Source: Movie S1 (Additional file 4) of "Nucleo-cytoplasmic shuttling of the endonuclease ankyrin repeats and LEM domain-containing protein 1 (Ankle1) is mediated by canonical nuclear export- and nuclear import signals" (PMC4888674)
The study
Ankle1 is a LEM-family protein with a GIY-YIG nuclease domain. The authors ask which parts of the protein control its location in cultured human cells, and whether that location depends on DNA damage or the cell cycle.

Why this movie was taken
It is part of the DNA damage and cell cycle tests. Living U2OS (human osteosarcoma) cells stably express GFP-Ankle1mut, a catalytically dead version (GIY replaced by AAA in the nuclease domain), used because long-term expression of the wild-type protein kills cells. Green is GFP and reports where this Ankle1 mutant is; no DNA marker is described for the movie. The cells are in 1 µg/ml mitomycin C, which creates DNA crosslinks. Single panel, spinning disc microscope, 63x/1.4 NA oil objective. One image every 7 min for about 22 h; the clock at upper left (hours:minutes) runs from 00:00 to 21:21. No scale bar is given.

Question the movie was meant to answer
Where is GFP-Ankle1mut in living cells over time in mitomycin C, including in any cells that divide, and does its distribution change?

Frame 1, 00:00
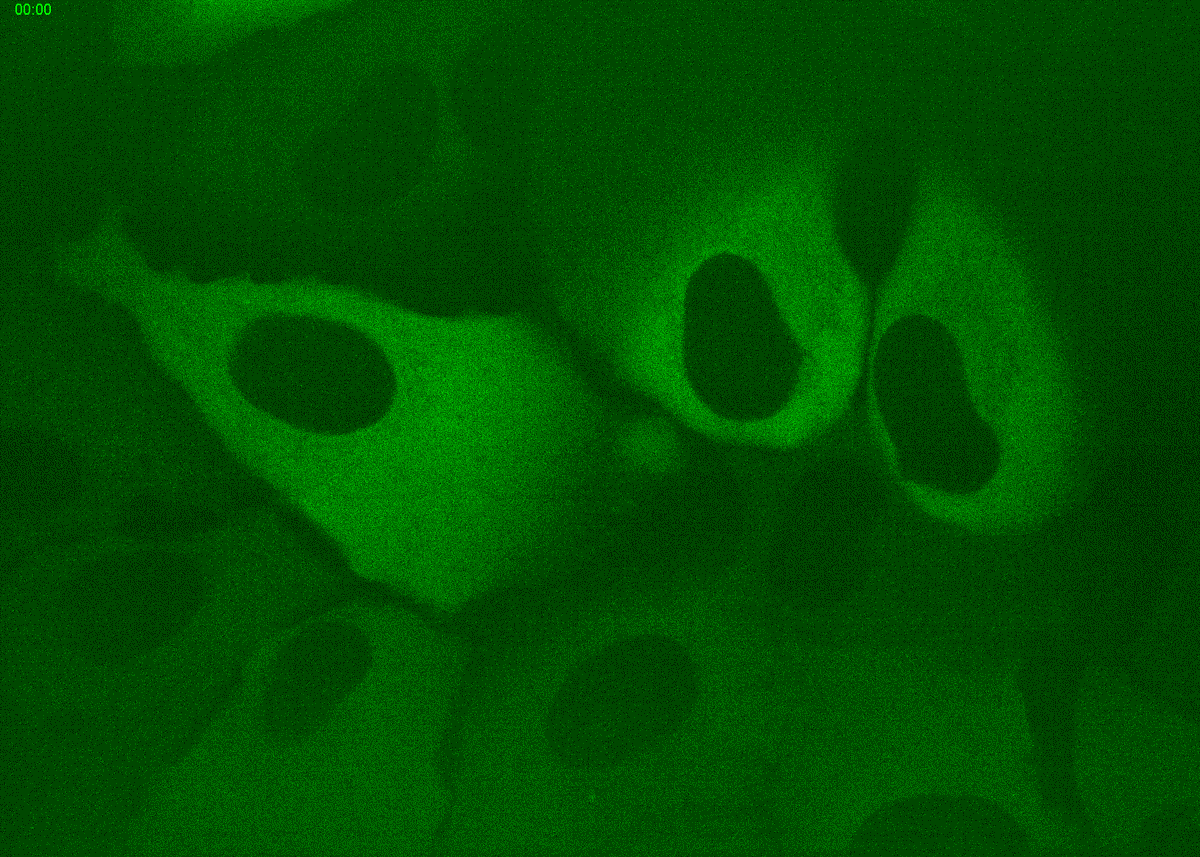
GFP-Ankle1mut sits in the cytoplasm of these U2OS cells and is kept out of their nuclei, so at the start the nuclease is separated from the DNA that mitomycin C crosslinks. Three strongly expressing cells show this best: GFP fills the cytoplasm almost evenly, while each nucleus is a sharply bounded void close to background, with no foci inside and no obvious rim. The fainter neighbours show the same pattern, so exclusion holds across a wide range of expression levels.

Ankle1 fused to GFP, probably around 90-100 kDa, should be too large to diffuse freely through nuclear pores. Its location therefore depends on import, export and retention. Earlier work indicates that Ankle1 shuttles and is exported efficiently, but a single image shows only the balance, not the traffic. The GIY-to-AAA mutation removes cutting activity, letting cells tolerate the protein for long periods.

Crosslinks block replication forks and can activate checkpoints, so the test is whether damage shifts that balance toward the nucleus. Mitosis is a second test, because envelope breakdown would give the protein access to chromosomes. All the cells whose nuclei can be made out are in interphase, with intact oval or indented nuclei; their exact cell-cycle stage cannot be read from GFP alone.

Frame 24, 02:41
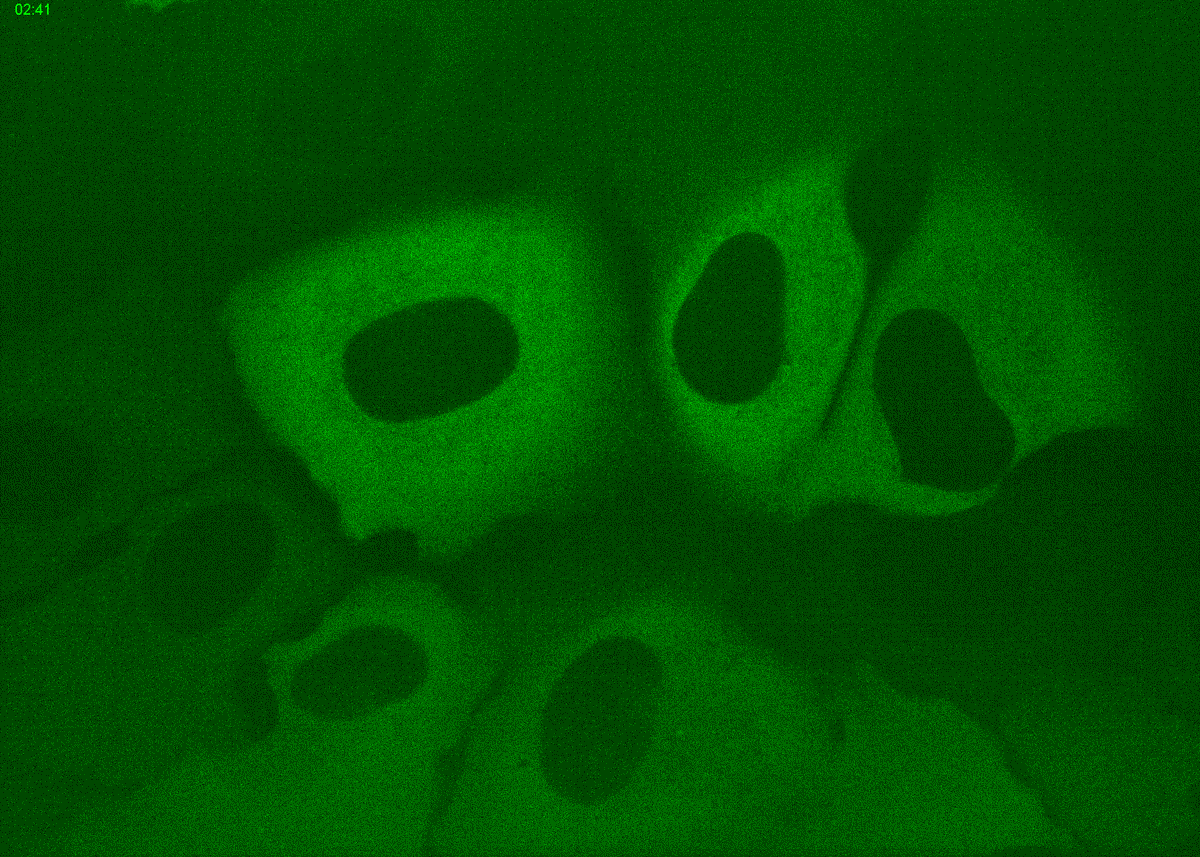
GFP-Ankle1mut stays out of the nucleus through the first 2 h 41 min in mitomycin C. Nuclei remain sharp-edged voids in bright and faint cells alike, so import has not visibly overtaken export or cytoplasmic retention. The large bright cell briefly shows one small GFP speck inside its nucleus at 00:35, which broadens into a faint patch by 01:03-01:17 and fades by 01:31. The bright neighbour's nucleus hazes at the same time, while ruffled cell margins come into view. A cytoplasm-filled fold on the underside of each nucleus, met by a lower optical section, explains this better than recruitment to damaged DNA. It is still early: mitomycin C must be reduced inside the cell before it crosslinks DNA, and the strongest checkpoint response usually awaits replication forks meeting those crosslinks. The movie has no damage marker, so it cannot show how much damage has accumulated.

The cells themselves are moving. The large bright cell withdraws its long tail over about two hours while its opposite side advances little, so it becomes compact and its nucleus ends up near the centre, turned slightly. Actomyosin contraction and release of rear adhesions probably drive this. Its neighbour also changes shape, and its nucleus deforms without GFP leaking in, showing that the envelope barrier holds. None of the tracked cells enters mitosis, so that test is still to come.

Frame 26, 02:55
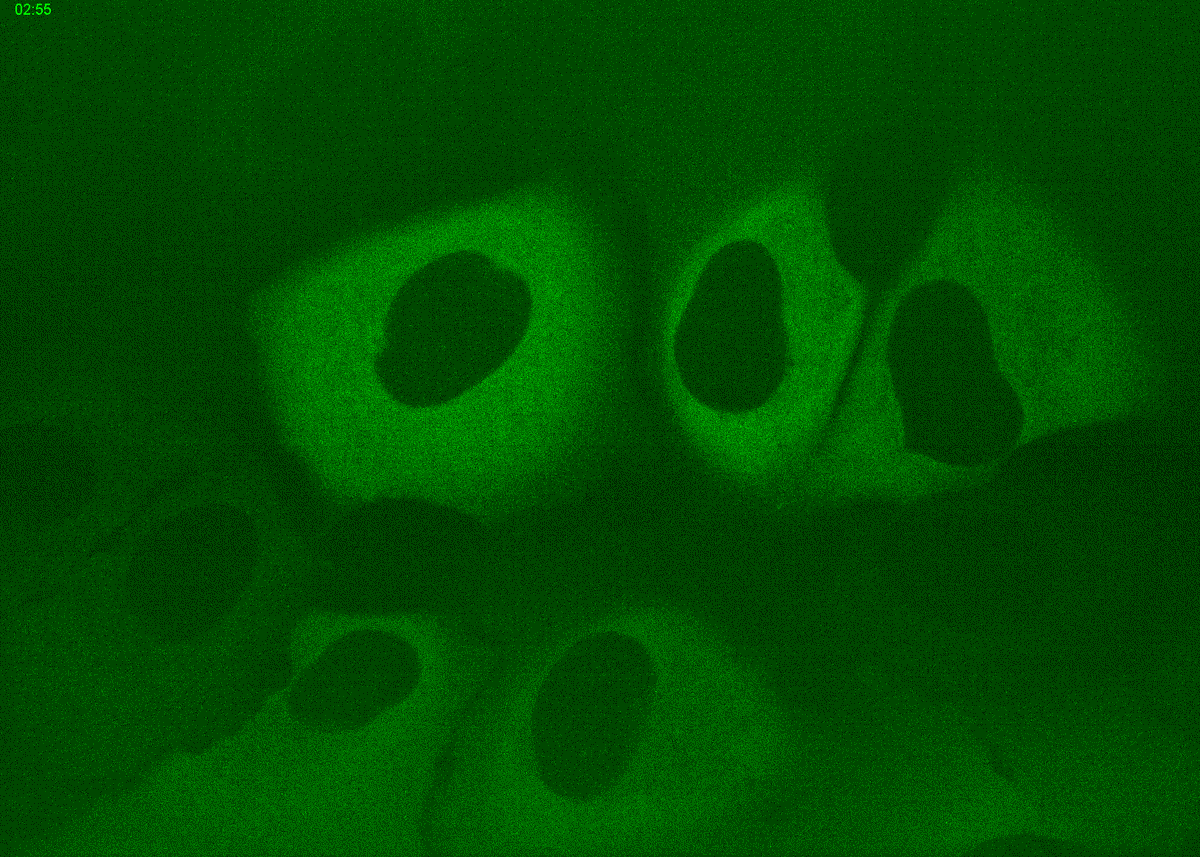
The large bright cell begins to deform its nucleus, yet GFP-Ankle1mut remains outside it. The nucleus drifts away from the retracting lower margin with a smooth outline for the first 7 min. It then turns more steeply and acquires small notches on two roughly opposite sides. GFP fills these notches but does not visibly rise inside, so they look like infoldings of an envelope that still separates the compartments.

Paired indentations could mark early mitotic entry: in other cells, separating prophase centrosomes lie in such pockets while microtubules and dynein pull on the envelope. The cell's further contraction would fit pre-mitotic rounding, so the earlier tail withdrawal may have been part of that, too. Without DNA or centrosome markers this is a guess, and cytoskeletal forces in a moving interphase cell could do the same.

The other tracked nuclei stay GFP-free, so no nuclear response to mitomycin C is visible.

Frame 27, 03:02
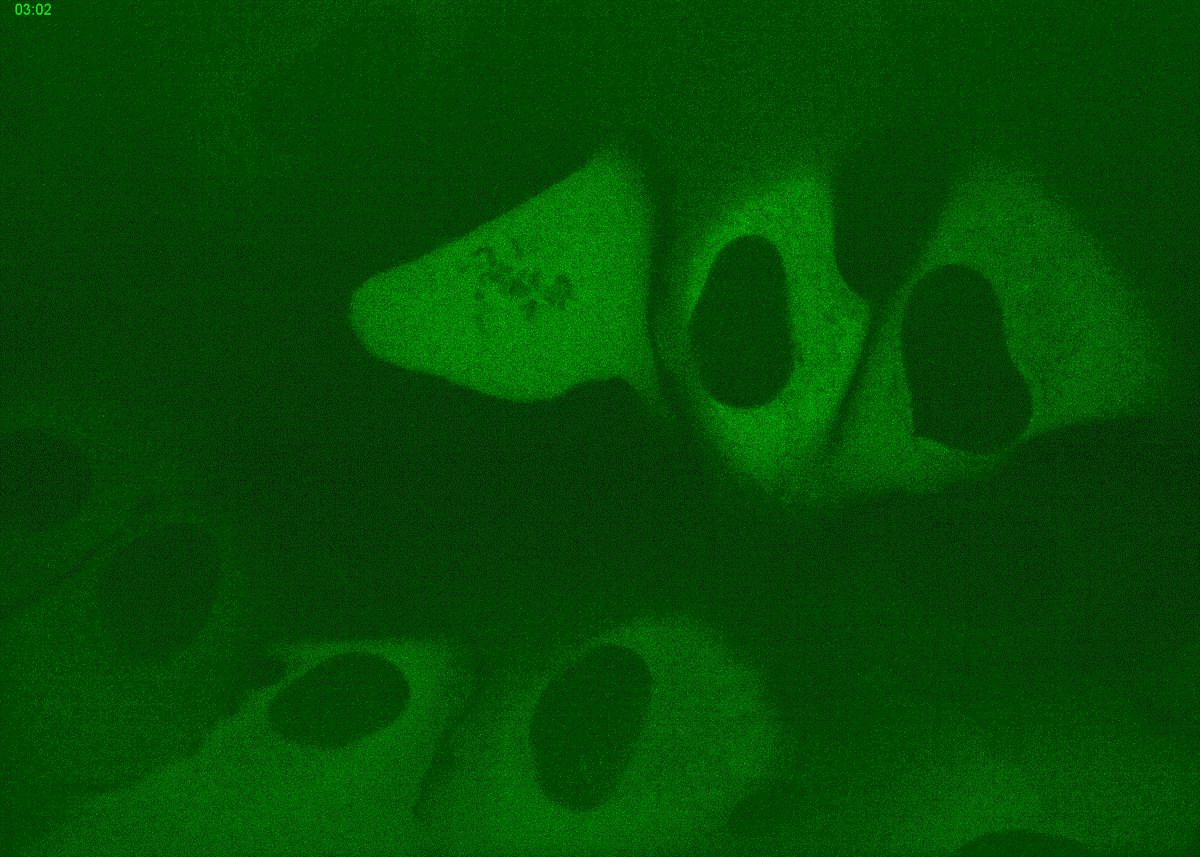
The large bright cell has entered mitosis. Its nuclear envelope breaks down within this single 7-min interval, and GFP-Ankle1mut floods the former nuclear space to about the cytoplasmic level. This supports the earlier reading of the paired notches as late prophase. Short, thread-like gaps in the GFP are almost certainly condensed chromosomes, scattered in a loose cluster rather than a plate, so the cell is probably in prometaphase.

Losing the barrier gives the protein access to chromosomes, yet it does not visibly accumulate on them. Compact chromatin seems simply to exclude it, though weak or transient binding would be missed. The intact envelope and its transport balance therefore kept the nucleus empty.

The cell also pulls in its margins sharply, consistent with mitotic rounding, but stays angular. Entering mitosis 3 h into mitomycin C, it had probably finished most replication before many crosslinks formed. Neighbouring interphase nuclei still exclude GFP.

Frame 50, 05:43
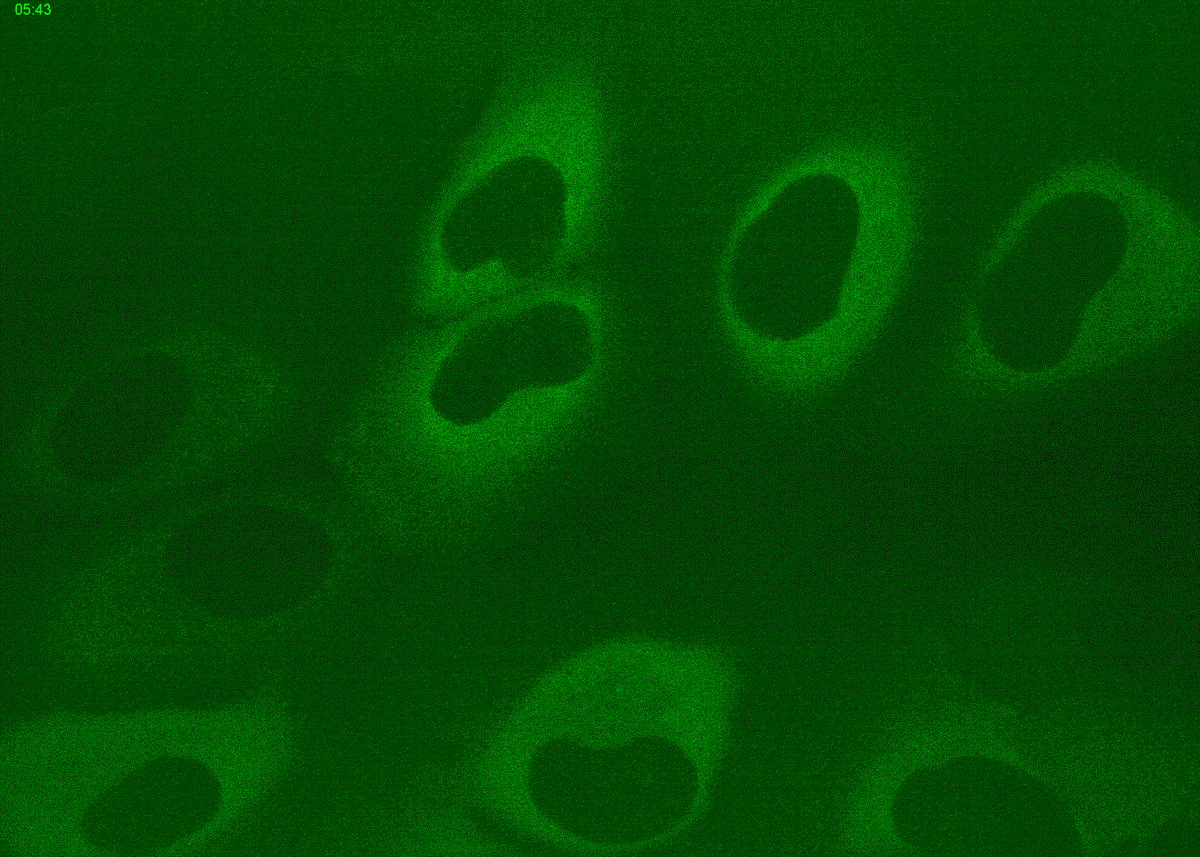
The mitotic cell completes division despite mitomycin C, and both daughters shut GFP-Ankle1mut out of their new nuclei. Its chromosomes line up in a metaphase plate by 03:16 and form two separated anaphase sets by 03:23, when the furrow is already pinching. Anaphase therefore starts 14-28 min after envelope breakdown, with no long mitotic arrest. GFP surrounds the plate and both sets without visibly collecting on them. By 03:30 two daughters are separate.

Exclusion returns quickly. By 03:44, about 20 min after anaphase, both chromatin masses have become bounded, GFP-poor nuclei, and they swell without filling: the lower daughter's gains about half in cross-sectional area by 04:26. Envelope reassembly close around chromatin probably leaves most cytosolic protein outside. As selective import then expands the nuclei, efficient export, poor import or cytoplasmic retention would keep this protein out. No GFP focus marks the gap between the daughters.

Both nuclei reform with GFP-filled clefts. The lower one smooths by about 04:12, whereas the upper one stays lobed and keeps a cleft. Uneven envelope closure around chromosome lobes may explain this; crosslink-related segregation faults are possible but unproven. The daughters spread, but their abrupt broadening at 04:05 and narrowing by 05:43 are shared by undivided neighbours, so a shifting optical section probably exaggerates both. Other nuclei still exclude GFP, even where they become kidney-shaped. A speck inside the lower central cell's nucleus near 05:15-05:36 may be a small infolding of its indented envelope.

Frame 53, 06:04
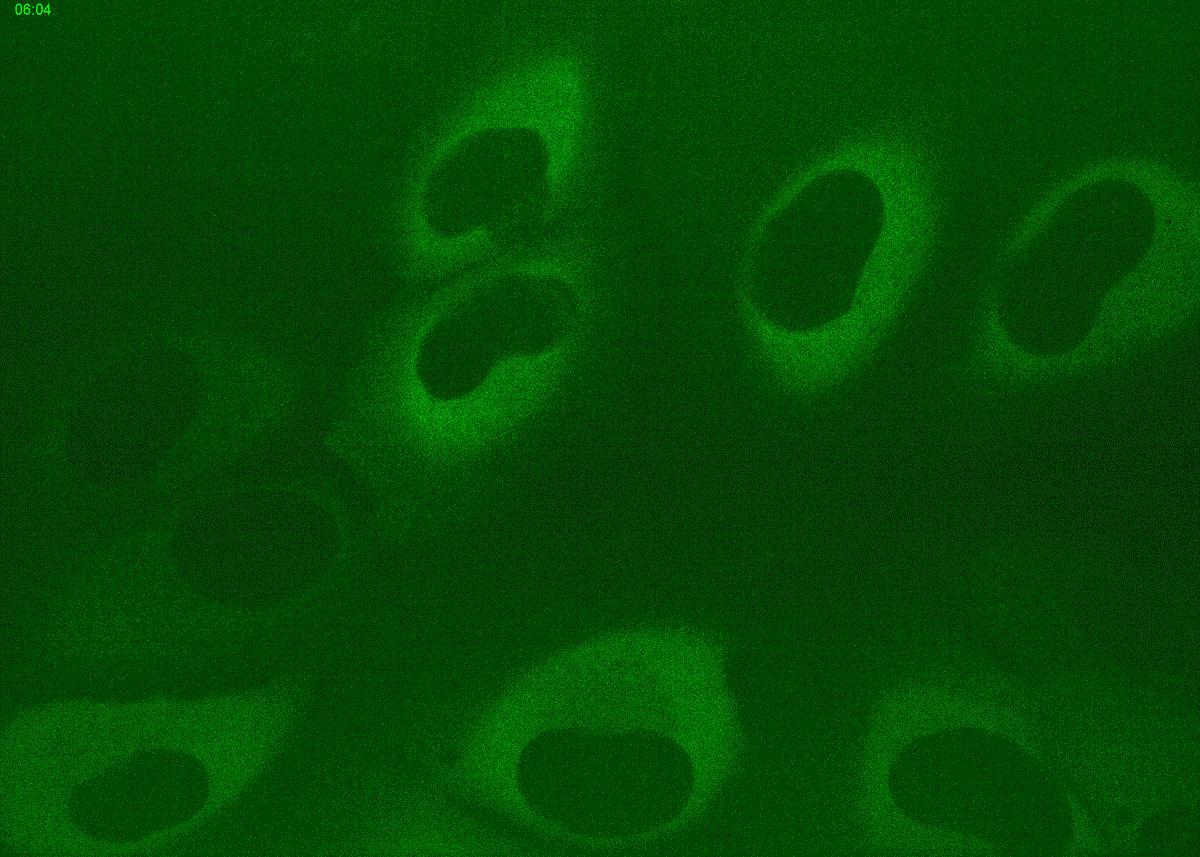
The daughter cells keep GFP-Ankle1mut out of their nuclei about 2.5 h after division, so early G1 has not brought it back in, and mitomycin C has not visibly recruited it.

Both daughter nuclei shift in the same direction, the upper one farther from the mother's former position, so the pair is probably crawling. The cytoplasm of each daughter looks narrower and gathered at one end, but the margins of undivided neighbours fade and soften too. The optical section probably lies higher in the cells and misses their thin edges, so this is weak evidence for contraction.

Parts of both daughter nuclei become less sharply outlined, with faint GFP haze over a lobe. This is most likely cytoplasm above or below a tilted nucleus entering the section. A leak through a ruptured envelope is less likely, because free protein should spread through the nucleus within minutes, yet the rest stays dark.

The neighbouring interphase cells shift in different directions, consistent with slow crawling, and their nuclei remain free of GFP foci.

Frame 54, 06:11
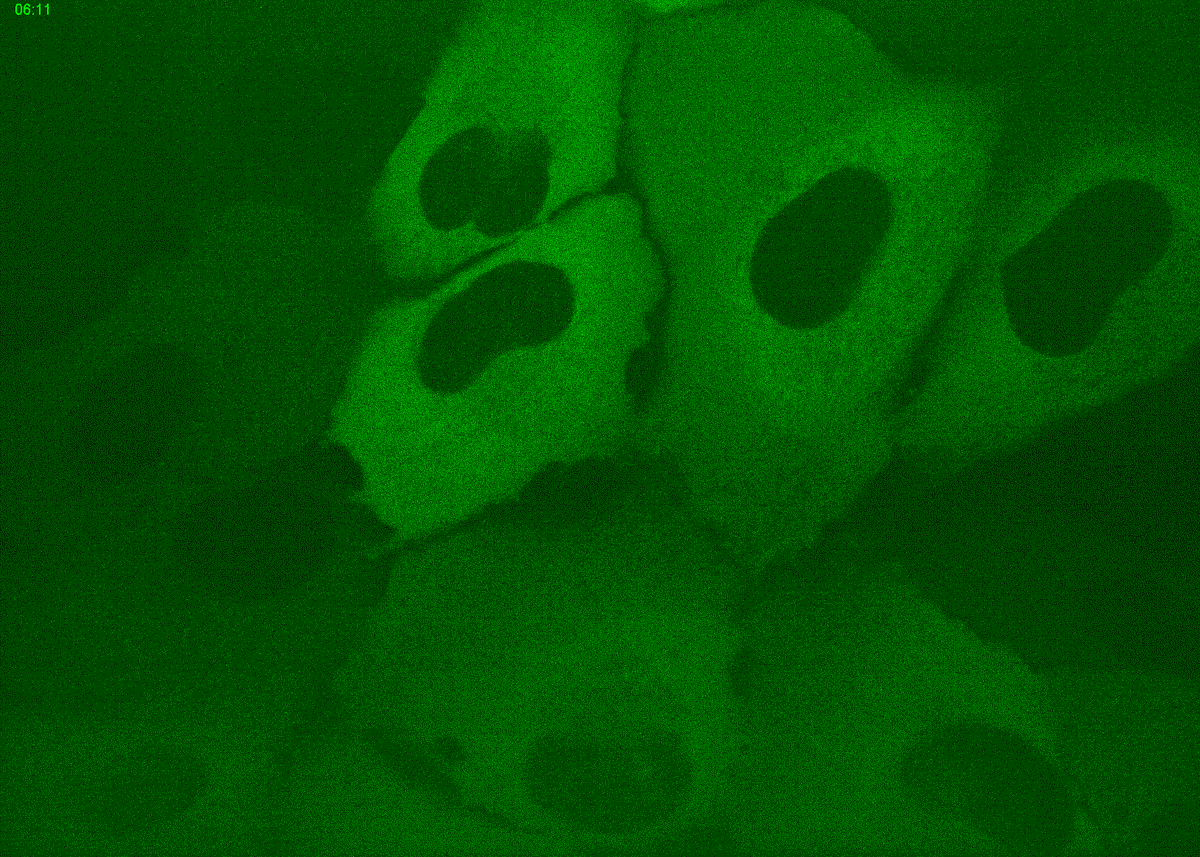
The cells probably did not re-spread in these 7 minutes. The optical section appears to have dropped toward the coverslip, since every cell gains broad, sharp-edged lamellae at once while the nuclei barely move. This lower plane shows the daughters already flattened in G1 and lying side by side across a narrow gap, with GFP-Ankle1mut extending almost evenly through their thin cytoplasm and no enrichment at their margins.

The brightest cells' nuclei still exclude GFP, including most of both daughter nuclei. The upper daughter's nucleus shows a cleft and a hazy lobe, consistent with a folded underside overlying cytoplasm. The lower central cell's nucleus turns mottled and loses contrast, most likely because cytoplasm beneath it enters the section. Import triggered by mitomycin C is a weaker explanation, as the change coincides with the focal shift.

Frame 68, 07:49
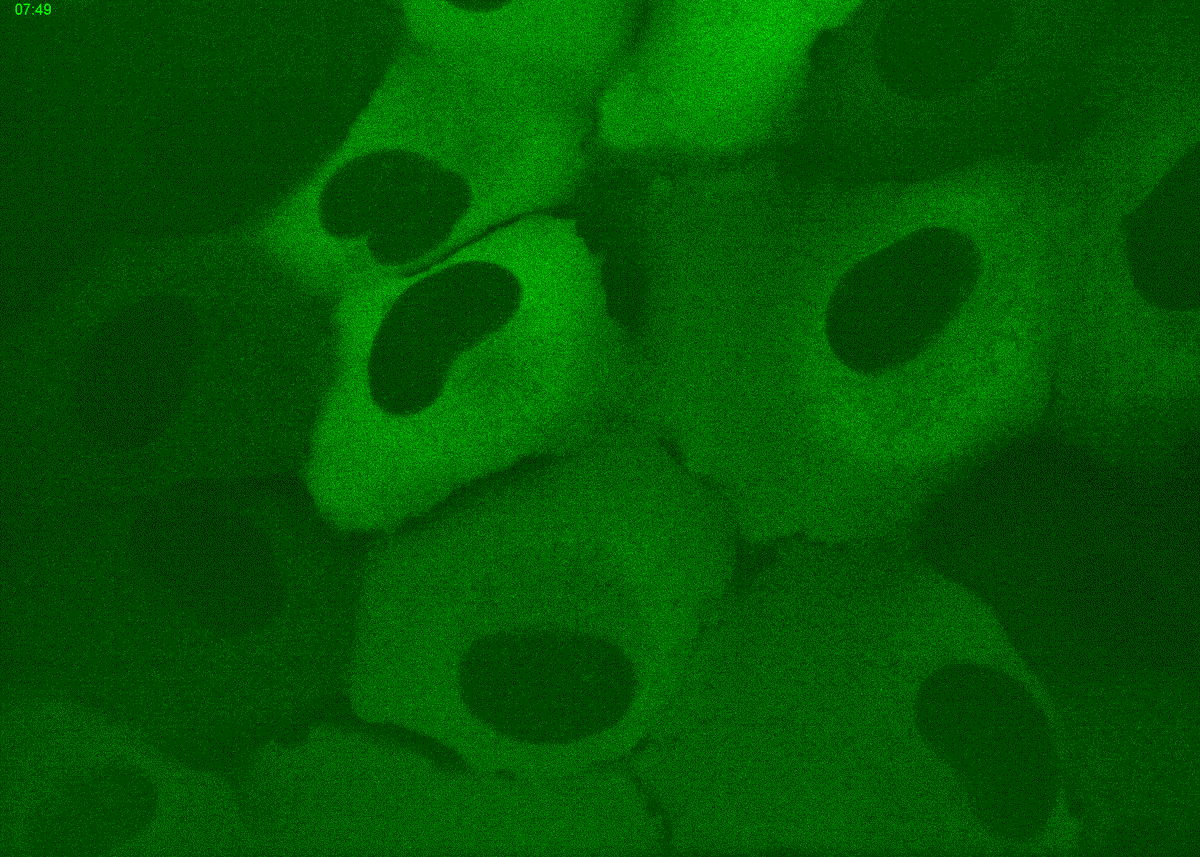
GFP-Ankle1mut remains cytoplasmic, and the nuclear haze that might have suggested import now has a simpler explanation. The haze deepens across several unrelated cells until about 06:46, then clears from them together; the upper daughter's hazy lobe and the lower central cell's mottled nucleus are both GFP-poor again by 07:49. Such synchronous reversal fits cytoplasm entering and leaving a drifting optical section, rather than damage-driven import or envelope rupture. More than 4 h after their division, both daughters exclude the protein. The upper nucleus keeps one GFP-filled cleft, so its uneven post-mitotic shape persists without a leak.

The cells keep crawling in different directions. The large neighbour withdraws its upper margin while its nucleus moves away, and a very bright cell advances into part of the vacated space, probably through actin-driven protrusion and adhesion turnover. The daughters stay side by side as both nuclei shift. None of the tracked cells enters mitosis after nearly 8 h in mitomycin C. One faint speck stays inside the lower central cell's otherwise dark nucleus, near the same end as before; a single lasting spot fits a small cytoplasm-filled envelope infolding better than scattered damage foci.

